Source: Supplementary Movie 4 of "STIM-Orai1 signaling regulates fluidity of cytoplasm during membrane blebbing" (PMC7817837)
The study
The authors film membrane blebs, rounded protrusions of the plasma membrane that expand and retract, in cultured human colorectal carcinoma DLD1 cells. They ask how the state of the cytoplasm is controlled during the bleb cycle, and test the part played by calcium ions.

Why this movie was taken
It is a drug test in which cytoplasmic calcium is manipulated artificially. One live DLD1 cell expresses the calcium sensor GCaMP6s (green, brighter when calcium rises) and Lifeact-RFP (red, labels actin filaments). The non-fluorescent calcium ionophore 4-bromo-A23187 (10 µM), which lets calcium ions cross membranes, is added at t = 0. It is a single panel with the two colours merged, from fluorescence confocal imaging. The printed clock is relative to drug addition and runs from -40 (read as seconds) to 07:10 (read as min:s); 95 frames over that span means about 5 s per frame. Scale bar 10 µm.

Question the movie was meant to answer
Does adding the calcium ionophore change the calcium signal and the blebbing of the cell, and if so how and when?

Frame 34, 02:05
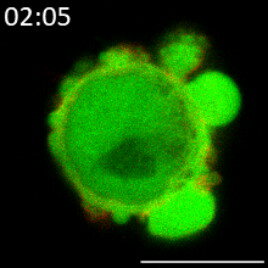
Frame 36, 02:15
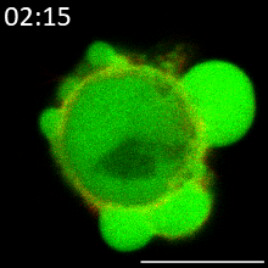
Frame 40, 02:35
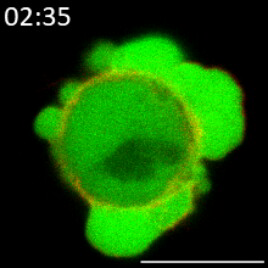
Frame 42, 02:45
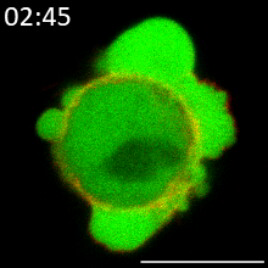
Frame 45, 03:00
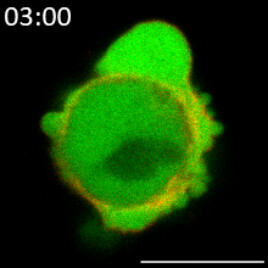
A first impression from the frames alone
High-calcium blebs seem to travel around the cell, repeatedly in the same direction, like circus movements. Seen: the active bulge moves around the rim in three rounds. Round 1 goes from the flank-shoulder bleb (02:05-02:15) to its neighbour (02:35-02:50), then the opposite shoulder and margin (03:20-03:35). Round 2 goes from the flank (03:30) to the shoulder lobe (04:00), the broad bleb over the cell (04:40-04:55), its far end (05:20) and the opposite margin (05:55-06:15), which then retracts. Round 3 goes from the flank (05:55) to the shoulder (06:25-06:40) and over the cell (06:55-07:10). By eye each advances about 1 degree per second, roughly 0.1 um/s at the body edge. The Lifeact rim forms on the trailing face while the leading end is rim-poor. The dark internal domain does not turn, so the cell is not rotating. Before the calcium rise, blebs mostly grew and retracted in place. Known: circulating blebs occur in some embryonic and other cells when membrane peels laterally. Inference: calcium moves this cell from stationary to travelling blebs, by weakening attachment or delaying the trailing cortex, and contraction behind pushes cytoplasm into the peeling front. The notes described these as separate merges and flows. Against a strict rule: the basal bleb spread the opposite way at 03:35-04:00, and some lobes entered from out of focus.

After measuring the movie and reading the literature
Neighbouring blebs swell in turn, without circling
In one calcium-loaded cancer cell, large membrane bulges appear in an ordered sequence along the rim, mostly as neighbours swelling and fusing in turn and in opposite directions on the two sides in two of three rounds, rather than as one bulge circling the cell.

What cannot be decided comes first. This is one cell with three rounds after calcium rises. No other movie repeats the ionophore, I ran no null with neighbour-triggered births, and the role of calcium is untested.

The first reader saw bulges moving around the rim three times in the same direction and proposed that calcium switches blebs from stationary to circulating. The ordered sequence is real on the side the reader followed. In an angle-time map of the edge, upper-side growth runs counter-clockwise in 3 of 3 rounds (0.29, 0.46, 0.44), and the pooled value was not reached in 500 random-birth simulations.

It is not circulation. The lower side runs clockwise in two rounds (-0.53, -0.77) and has no clear direction in the third (-0.08), so opposed spread holds in 2 of 3. In the preceding window, 60-130 s, as calcium was rising, both halves ran clockwise (-0.44, -0.31). Handedness is therefore not fixed. The lower-left sector stays quiet, and the interior does not rotate.

Mostly, one bulge does not travel. None of 27 tracked peaks moved more than 45 degrees; unrolled frames show adjacent lobes opening in turn and fusing. Round two is the exception: its upper bulge's centroid advanced about 0.6 degrees per second, with more Lifeact on the trailing part, mirrored on the lower side. Rounds one and three show little asymmetry, and a cruder measure went against it. Slopes fitted within events changed sign with threshold, and at two of three thresholds more upper events sloped clockwise.

The calcium switch is not supported. The pre-drug index is near zero, which favours a change, but the record is short and the change in peak displacement is not significant (p=0.14). The authors' own Supplementary Fig. 3a shows growth bands sloping in both directions in a vehicle cell, by eye.

The account I prefer, at about 60%, is a short-range sequence of neighbours made conspicuous because ionophore blebs are larger, longer-lived and fuse, as the authors report. That a bleb triggers its neighbour, or that regrown actin sets direction, is inference; rim actin merely anti-correlates with edge growth. Lateral peeling is a serious rival at about 25%.

The paper reports fusion in this cell and plots such maps, but I found no discussion of direction in the passages read. Fig. 4 and the full text were not opened. What is new is small: the order of spread in one cell. Measuring band slope before and after drug in many cells would settle whether calcium matters.

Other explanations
(a) One-way circus movement switched on by calcium, about 5%. For: upper half CCW in 3 of 3. Against: lower half opposed in 2 of 3, earlier window reversed, no bulge crosses the quiet sector, control map sloped. If a relay picks sides at random, three alike is 1 in 4. 
(b) Lateral peeling fronts, made longer by calcium, about 25%. For: round 2 centroid, edge and actin asymmetry on both sides; low index before drug. Against: rounds 1 and 3 weak, displacement change p=0.14, short pre-drug record. 
(c) Independent blebs in chance order or crossing the focal plane, about 10%. For: lobes at 195-200 and 255-270 s appear blurred first; single plane; threshold-dependent event slopes. Against: index beyond the random-birth null. 
(d) Cell rotation: excluded.

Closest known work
Nearest opened: PMC7817837, the source (passages and figures): same cell, fusion, enlargement and angular maps; direction and order of spread not described where I read. What is left as new is only the order of spread in this one cell. PMC13083957 (passages): calcium and bleb growth, no lateral travel found. PMC9337749 (passages): bleb placement, no circus movement found. PMC4632591 (searched, no match for circus, travel or propagat). PMC5762918 (opening of abstract only): cortical travelling waves, not blebs. Circus movements are known to me from general knowledge; my searches did not return those papers, so this is an unchecked lead.

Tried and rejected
Per-event slopes: signs change with threshold, so not used either way. First rim-red behind/ahead measure: confounded by the bright non-blebbing edge; replaced, but its contrary result is reported. Split-optimised divergence: 0.86 in the main movie after calcium, but 0.38 before and 0.48 in Movie 7's first 22 frames; the angle was chosen to maximise it, so I do not rest on it.

